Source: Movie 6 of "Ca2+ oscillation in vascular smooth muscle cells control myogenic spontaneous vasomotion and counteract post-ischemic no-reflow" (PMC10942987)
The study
The authors block the middle cerebral artery (MCA) of mice with a filament for 2 h, withdraw it, and use two-photon microscopy through a cranial window in pentobarbital-anaesthetised animals to study spontaneous movements of arteriole walls (vasomotion), smooth muscle calcium and blood flow.

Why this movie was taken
It shows a SMACreER:ME-Linker mouse, in which smooth muscle cells express a linker tethering mitochondria to the endoplasmic reticulum, together with GCaMP6s. Left: MCA region before occlusion. Middle: after 2 h occlusion and 22 h reperfusion (labelled "Occ.2h Rec.22h"). Right: arteriole radius change (ΔR/R0) over time, dashed before, solid after; bars 2% and 20 s. The green line probably marks where radius was measured. Images are shown in red only; the movie caption does not say what red reports (elsewhere lumens are filled with red rhodamine B-dextran). Clock 1.08 to 108 s, about 1.08 s per frame. Scale bar 60 µm.

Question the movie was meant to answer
How does the arteriole wall move over time in this mouse before and after the temporary occlusion?

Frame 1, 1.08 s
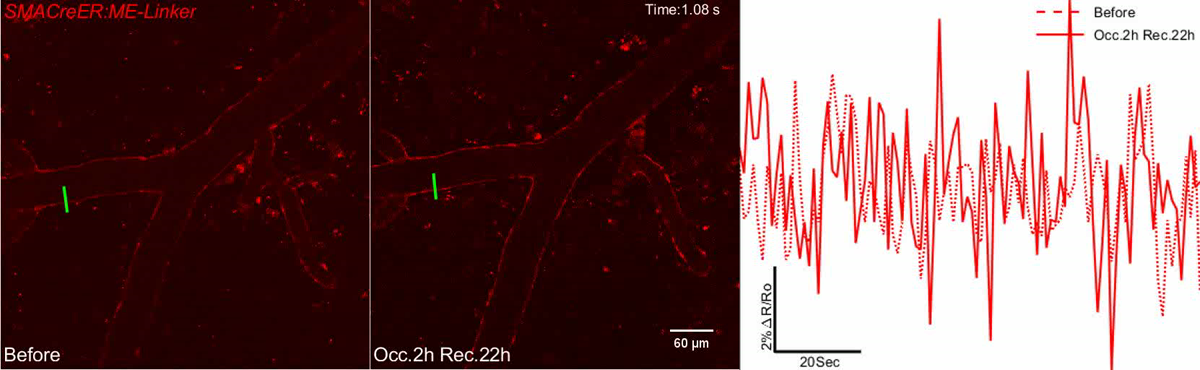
Smooth muscle cells wrap this branching MCA-territory arteriole and set its radius. In vasomotion generally, their cytosolic calcium rises and falls about every ten seconds, driving actomyosin to tighten and relax; gap junctions help neighbouring cells act together. The ER releases and reabsorbs much of that calcium, and nearby mitochondria take some up and supply ATP. Here a linker holds the two organelles together, so the experiment asks how the wall moves when that contact is enforced through ischaemia and reperfusion.

The same trunk and branches are recognisable before occlusion and 22 h after reperfusion, and the measured branch is about 50 µm wide in both, so the arteriole shows no gross collapse or sustained spasm. The signal outlines walls around dark lumens, so it is probably a tag on the linker in smooth muscle rather than plasma dextran; artificial linkers of this kind can be built around red fluorescent protein (PMC5300905). It therefore does not report calcium or flow.

The radius traces, already drawn in full, swing irregularly by a few percent in both states, with some excursions larger after the stroke. The measuring line runs from mid-lumen across one wall only, so each trace probably follows a short piece of a single wall, and 2% is only about 0.5 µm. Measurement jitter can thus make fast spikes; a swing is most credible when both labelled walls move apart or together. Preserved movement alone does not prove preserved calcium rhythm or that the linker caused it.

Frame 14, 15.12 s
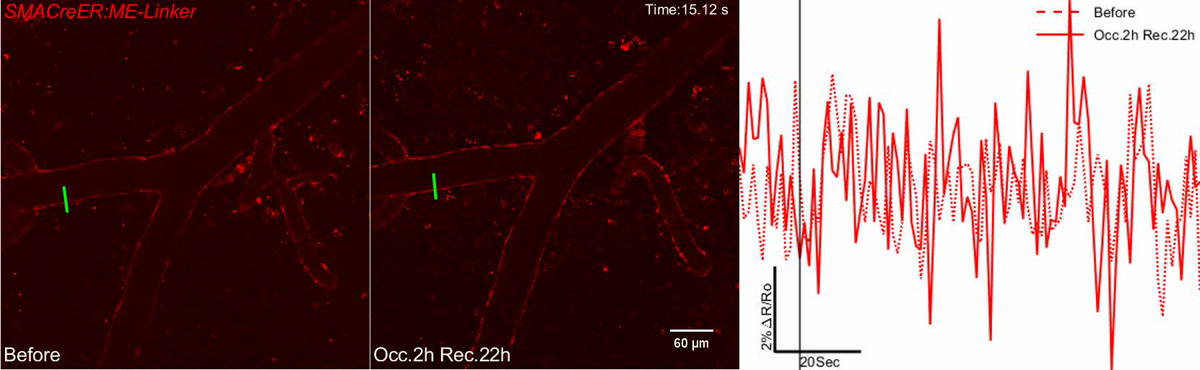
The reperfused arteriole constricts: after two wide points near 3 and 6 s, the next peaks of its trace are progressively lower, and by 15 s its radius reads about 4% below the 6 s peak. The two labelled walls beside the measuring line draw together over the same period, by roughly 3% of the diameter or 1.4 µm, so at least part of this narrowing is a true calibre change rather than an error on one wall. Over roughly nine seconds it fits one constricting phase of vasomotion, with smooth muscle probably shortening as cytosolic calcium rises, though calcium is not shown.

Before occlusion, the trace stays mostly lower, then jumps by about 4% near 14 s within a sample or two. That is fast for smooth muscle relaxation, and the paired walls do not move apart to match, so wall-detection error is the likeliest cause, with undersampled heartbeat or breathing also possible.

The label stays steady, and it forms crosswise bands where a side branch leaves the trunk, probably ring-like smooth muscle cells seen face-on. This supports a smooth muscle tag. The recordings are a day apart, so their relative timing means nothing.

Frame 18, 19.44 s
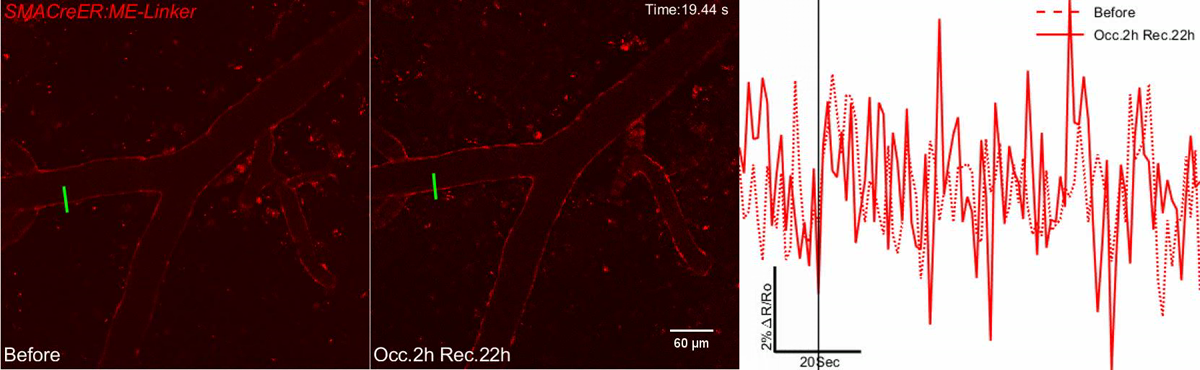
The reperfused arteriole stays narrow. Its trace is low apart from one brief widening near 18 s, and at 19.4 s it reaches its lowest point so far, about 5% below the 6 s peak. The paired walls remain about 3% closer than at 6 to 7 s throughout, so the narrowing lasts about 13 s rather than ending at 15 s, still plausible for one slow vasomotion phase. Smooth muscle tone is probably sustained here, with enough cytosolic calcium to keep actomyosin engaged.

The two sharp steps are not credible as muscle. The trace widens by more than 2% and then falls about 3%, roughly 0.7 µm, in single samples, but the separation of the two walls does not follow either step. They are therefore probably errors in detecting one wall on top of a genuinely narrow calibre.

Before occlusion, the trace drops back from its brief peak and stays low through most of this interval. That peak was thus a transient, not the start of a sustained dilation. Wall label and branch shape stay steady in both recordings, with no visible local spasm.

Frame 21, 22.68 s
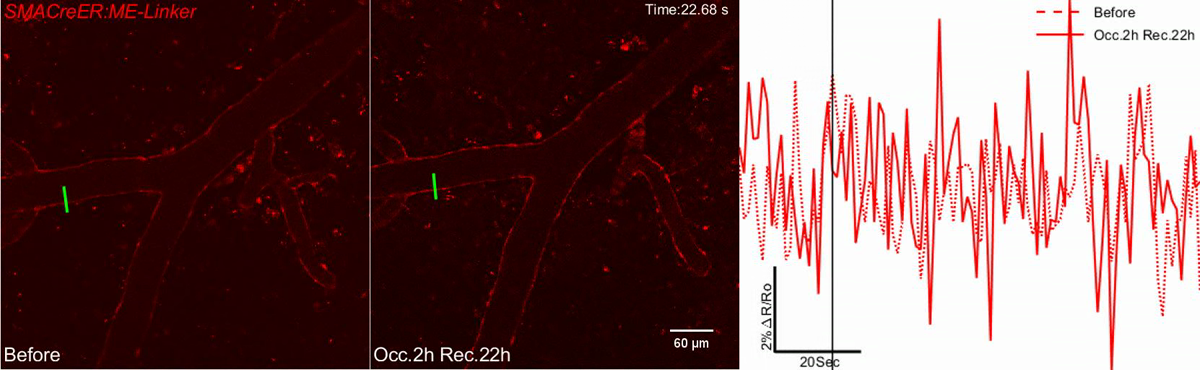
The reperfused arteriole probably has not yet left its narrow phase, although its trace suggests so. The trace rises about 4.5% from the 19.4 s minimum in two samples, nearly regaining the 6 s peak, then gives back about 1.5% by 22.7 s. The paired labelled walls move apart by only about 1% and are close together again at 22.7 s. A little smooth muscle relaxation, as the ER and plasma-membrane pumps clear cytosolic calcium, is possible, but most of this rise looks like recovery from a falsely low reading. A completed slow cycle of about 15 s, which the trace peaks would imply, is therefore not established.

Before occlusion, the trace also widens, by about 3.5%, and reaches its highest point so far at 22.7 s. This rise builds over about three samples, unlike the abrupt 14 s spike, which is a better pace for muscle relaxation. Yet the two walls do not separate by a matching amount, so the dilation is uncertain too. The coincidence in time is chance, and wall label and branching stay unchanged.

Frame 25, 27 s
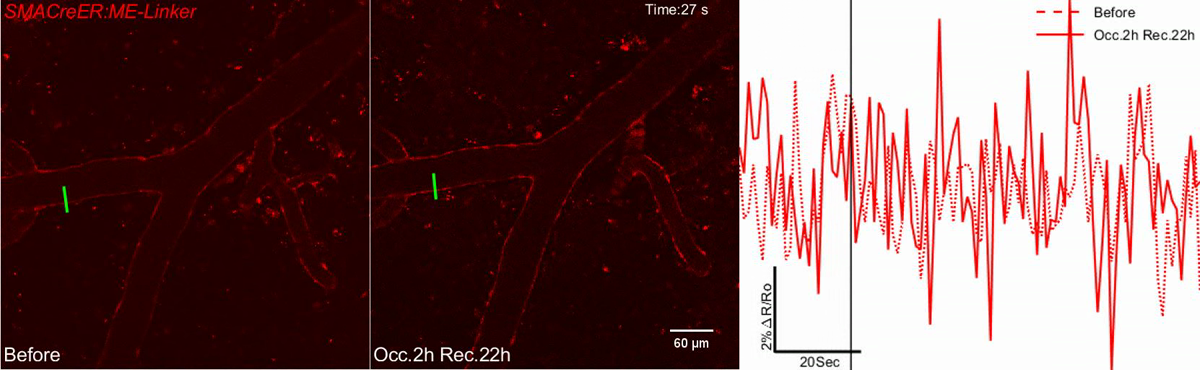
The reperfused arteriole begins to widen only at the end of this interval. Its trace alternates: up near 25 s, down at 26 s, then up about 2% at 27 s to roughly its 21.6 s level. The paired walls ignore the first of these reversals and stay about 1% narrower than average until 26 s, then separate by about 1.5% by 27 s, possibly the start of smooth muscle relaxation. Reversing at every sample means a period near 2 s, the fastest this sampling can show. Heartbeat (5 to 10 Hz) and breathing (1 to 2 Hz) in rodents (PMC12361817) are both too fast to follow here, so undersampled pulsation or wall-detection error probably dominates the zigzag. The larger post-stroke excursions thus cannot simply be taken as stronger vasomotion.

Before occlusion, the trace dips by about 2% near 25 s, then returns by 26 to 27 s almost to its 22.7 s peak. Staying high for about 5 s would fit low smooth muscle tone, but the separation of the two walls stays close to its average, so a true dilation is not confirmed. The labelled walls show no local constriction in either recording.

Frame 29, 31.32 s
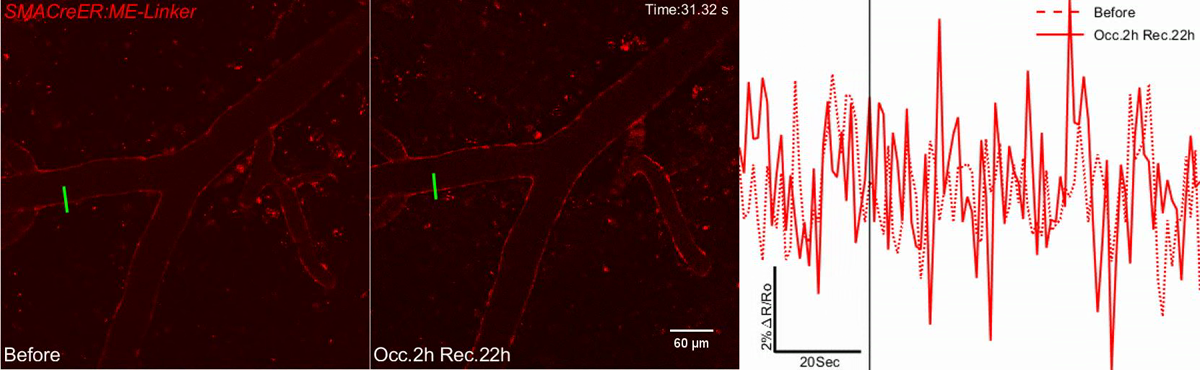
The reperfused arteriole relaxes gently. Its paired labelled walls, which had begun to separate at 27 s, hold and then widen to about 2% beyond their 25 to 26 s spacing by 31.3 s. A slow change of this kind fits smooth muscle losing tone, probably as cytosolic calcium is cleared, though the tag cannot show this. The trace instead drops over 3% in one sample, to 28.1 s, then climbs over the next three back to its 27 s level. The walls do not share that drop, so it is probably one low reading that continues the earlier zigzag, while the end of the climb agrees with the true widening.

Before occlusion, the trace falls about 3% between 27 and 30.2 s, mostly in the middle of that run, then recovers just under 1% by 31.3 s. Falling the same way over three samples is a credible pace for smooth muscle shortening. However, the spacing of the two walls changes by less than about 0.5%, so any constriction of the whole vessel is much smaller than the trace suggests. The wall can thus still change calibre a day after ischaemia, without visible local spasm, but this interval does not establish a regular rhythm.

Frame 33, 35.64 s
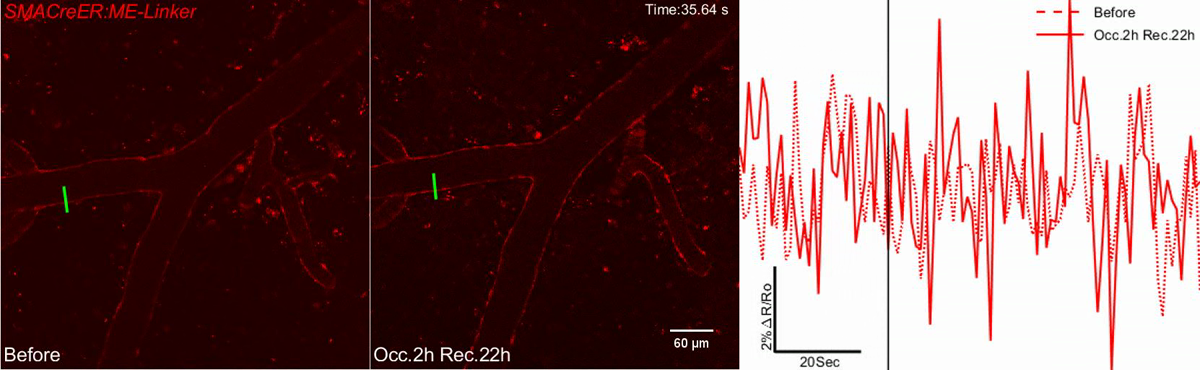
The reperfused arteriole stays relaxed. Its paired walls remain about 1% wider than average and end the interval no narrower than at 31.3 s. The trace, by contrast, drops about 3% in one sample at 32.4 s, returns at 33.5 s, stays wide for one more sample, then drops over 3% again by 35.6 s. The second drop has no counterpart in the wall spacing and the first almost none, so wall-detection error, perhaps with undersampled pulsation, probably makes both. Smooth muscle tone is probably still low.

Before occlusion, the small recovery in the trace at 31.3 s fades over three samples, taking the radius down just over 1% to slightly below its 30 s low by 34.6 s. The two walls come about 1% closer at the same time, so a slight constriction is credible, with smooth muscle probably holding a little more tone as cytosolic calcium stays raised. The trace then jumps about 2% in the last sample, but the walls stay close, so that jump is probably not a dilation. Neither recording shows local spasm.

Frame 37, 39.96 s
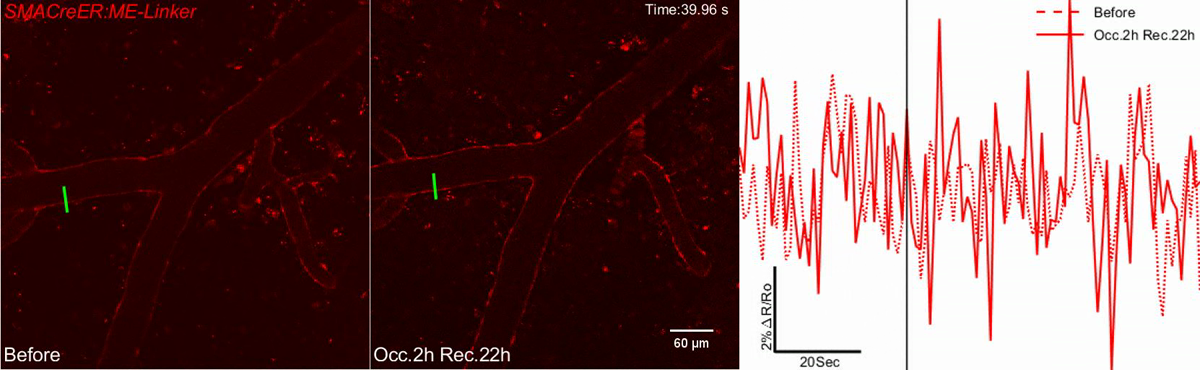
The reperfused arteriole completes a slow dilation. Its paired labelled walls separate further, to more than 2% above average near 38 s, so over roughly 12 s the diameter has grown by about 3%, close to 2 µm; the next stretch of the same branch widens with it. This is the pace and coherence expected of smooth muscle cells relaxing together, probably as cytosolic calcium is cleared. The trace does not show it: the radius regains about 2.7% in one sample, narrows by about 2% over the next two, just when the walls are widest, then jumps about 2.6%. Those one-second jumps still point to undersampled pulsation or wall-detection error.

Before occlusion, the widening seen in the trace at 35.6 s was a single-sample excursion: it reverses by about 2.5% in two samples, and at 37.8 s the radius sits slightly below its 34.6 s low. The paired walls also stay slightly under their average spacing, so a weak constricted phase, with smooth muscle probably holding tone, is plausible. The trace then widens by roughly 2% by 40 s, which two samples cannot establish as relaxation. The labelled walls show no local spasm in either recording.

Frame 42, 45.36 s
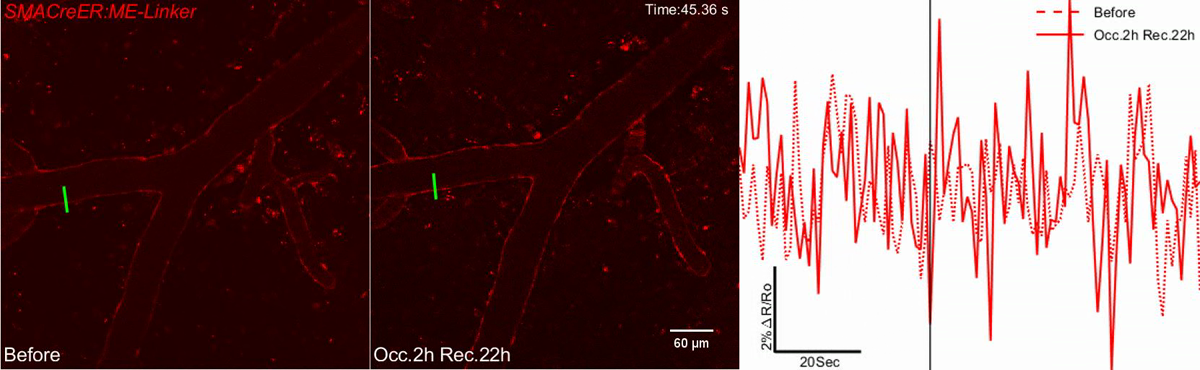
The reperfused arteriole gives back part of its slow dilation. Its paired walls come together by about 2% between about 38 and 43 s, which could be smooth muscle regaining some tone as calcium re-engages actomyosin. The trace also falls, by about 2.7% in one sample, and stays low for three samples. It then rebounds about 2% and drops about 4% to a new low, slightly below that at 19.4 s. The rebound has a counterpart in the walls, but at the 45.4 s low they are near their average spacing. That low is therefore probably an error on the measured wall, not a constriction.

Before occlusion, the trace falls by about 3% over three samples to its lowest point so far near 43 s, then rises about 3% in two samples by 45.4 s, roughly 1% short of its 27 s level. Taken alone this could close one slow cycle of about 18 s, with tone building and releasing. The two walls change spacing by less than about 1%, however, so a whole-vessel cycle of that size is not supported. Neither recording shows local spasm.

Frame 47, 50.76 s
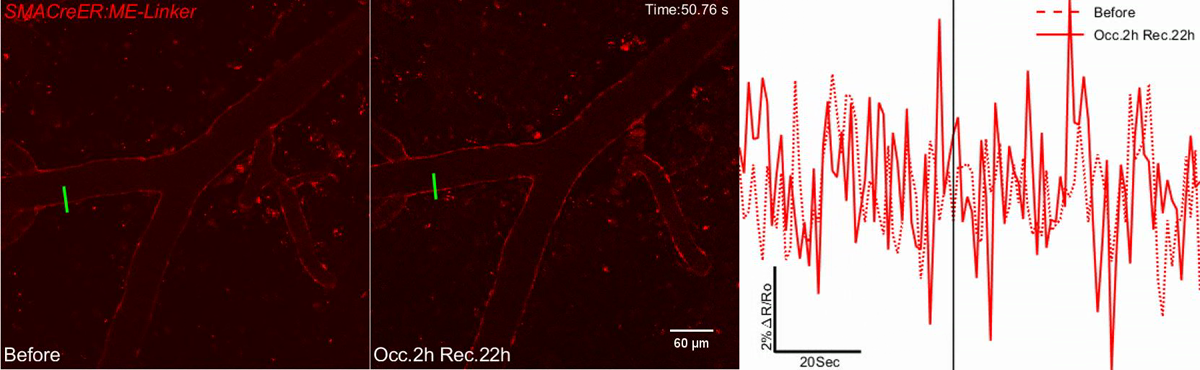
The reperfused arteriole makes its largest excursion so far, and part of it is a true widening. Its trace climbs about 7% from the 45.4 s low in two samples, peaks at 47.5 s, then loses about 4% in one. At the peak both labelled walls lie farther apart, by about 3% of the diameter or 1.5 µm above average, while the surrounding tissue hardly moves. Sideways brain motion therefore cannot explain it, although a brief change of focus could contribute. The rest of the climb mostly undoes the false low at 45.4 s. Smooth muscle rarely releases and regains tone within three seconds, so a passive stretch by undersampled pressure or breathing pulsation is a possible cause.

The gentler widening that follows, about 1.5% in the trace by 50.8 s, is also shared by both walls and fits muscle relaxation better.

Before occlusion, the trace narrows by almost 2% over two samples, recovers about 1%, then narrows again, while the wall spacing stays constant. The dilation read at 45 s did not last. Neither recording shows visible ballooning or spasm.

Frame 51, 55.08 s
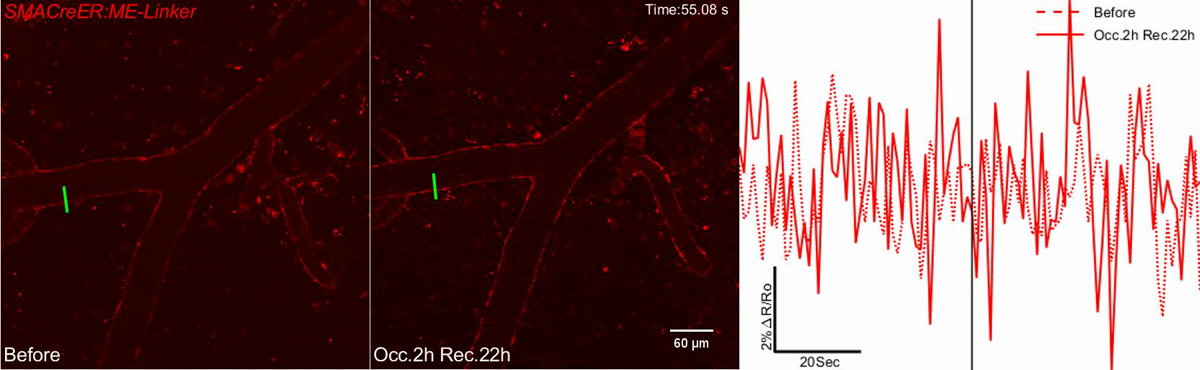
The reperfused arteriole completes its gentle dilation and then narrows. Its radius rises just under another 0.5% to 51.8 s, so the widening in the trace totals nearly 2% over three samples, about 3 s, and the paired walls reach about 3% above their average spacing. That agreement strengthens the case for real smooth muscle relaxation, probably as cytosolic calcium is cleared. The radius then drops about 2.4% in one sample and stays within roughly 0.6% of that level through 55.1 s. Both walls come together by a similar amount and stay there, so the narrowing is real, though abrupt for muscle shortening alone; some regained tone is likely during the 2 s that it lasts.

Before occlusion, the trace widens just over 1% in one sample, reversing the narrowing noted at 50.8 s, then holds almost constant for about 3 s, varying by only 0.1 to 0.2%. The wall spacing is equally quiet, so tone is probably steady here. Such a run shows that wall-detection error is not always large. The labelled walls show no local spasm in either recording.

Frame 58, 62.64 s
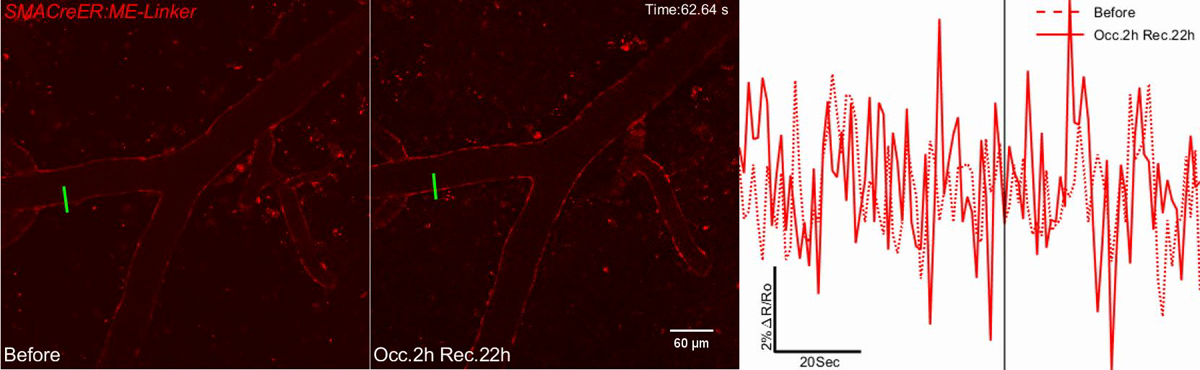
The reperfused arteriole shows its most abrupt reversals so far, yet ends almost where it began. Its radius falls about 1.5% in one sample, rises about 3%, then drops nearly 5% over two samples to a new low at 59.4 s, slightly below that of 45.4 s. It rebounds by more than 5%, close to 1.4 µm, in the next sample and loses about 3% by 62.6 s. The paired walls move in the same directions, but by only about a third to a half as much: they separate by about 2% in the rebound. Smooth muscle cannot plausibly relax that far in a second, so the shared part is probably undersampled pulsation, and the remainder is error on the one measured wall. The tissue around the vessel does not shift in step. The return to within about 0.5% of the 55.1 s level suggests that average tone changed little.

Before occlusion, the quiet run ends and the trace also alternates: it narrows by about 1.5%, widens by over 2%, then swings back and forth by 1 to 2%. The wall spacing varies by only about 1%. Fast reversals thus occur without ischaemia, but are larger here afterwards. The labelled walls show no spasm or ballooning, so this interval adds no clear evidence for a preserved or altered slow rhythm.

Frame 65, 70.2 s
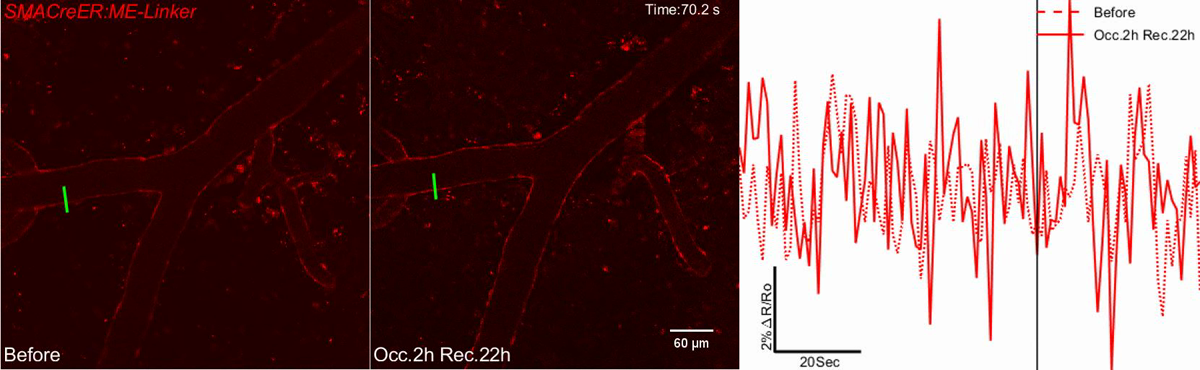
The reperfused arteriole narrows, with little to show a regular rhythm. Its trace jumps almost 2% wider in one sample, then narrows by about 1.7% over the next three, to 67 s. The two labelled walls also come together from about 65 s, and by 69 to 70 s they lie between 2 and 3% closer. A change spread over several seconds is slow enough for smooth muscle shortening, probably as calcium re-engages actomyosin. The trace interrupts it with a widening of more than 3% in one sample and a loss of about 4% in the next two, ending just under 1% below the 62.6 s level. The walls separate by only about 1% at that spike, so most of it is probably wall-detection error, with some undersampled pulsation.

Before occlusion, the trace fluctuates until about 67 s, then narrows by roughly 1.5 to 2% in two samples and stays near that level at 70 s. This could be the start of renewed tone, but the paired walls have not yet come together. Neither set of labelled walls shows local spasm, so the post-stroke low here does not indicate lasting constriction.

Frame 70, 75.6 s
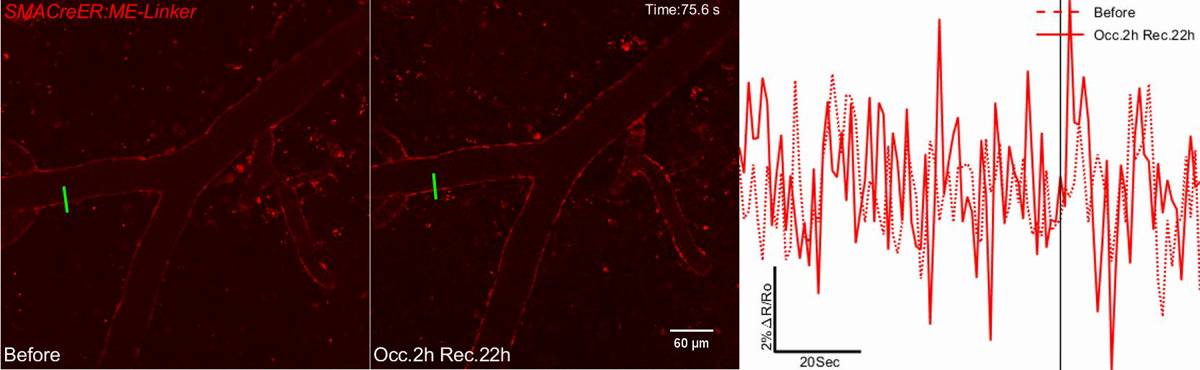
The reperfused arteriole settles out of its fast swings and recovers some width. Its trace first jumps about 3% in one sample and falls back in the next, almost exactly to its 70.2 s level, too quick a round trip for smooth muscle. The two labelled walls move the same way by about half as much at most, so the spike is better explained by wall-detection error with some undersampled pulsation. The radius then rises by 1.5 to 2% over three samples to 75.6 s, pausing once. The walls separate by about 1% between 70 and 74 s and then hold, so a slight muscle relaxation is plausible, probably as cytosolic calcium is cleared, though this is a short run.

Before occlusion, the trace stays low until about 74.5 s, apart from one single-sample widening of about 1.5%, and may just be starting to widen. The paired walls come together slightly, by about 1%, from 73 s, which weakly supports renewed tone. The labelled walls remain steady in both recordings, without local spasm.

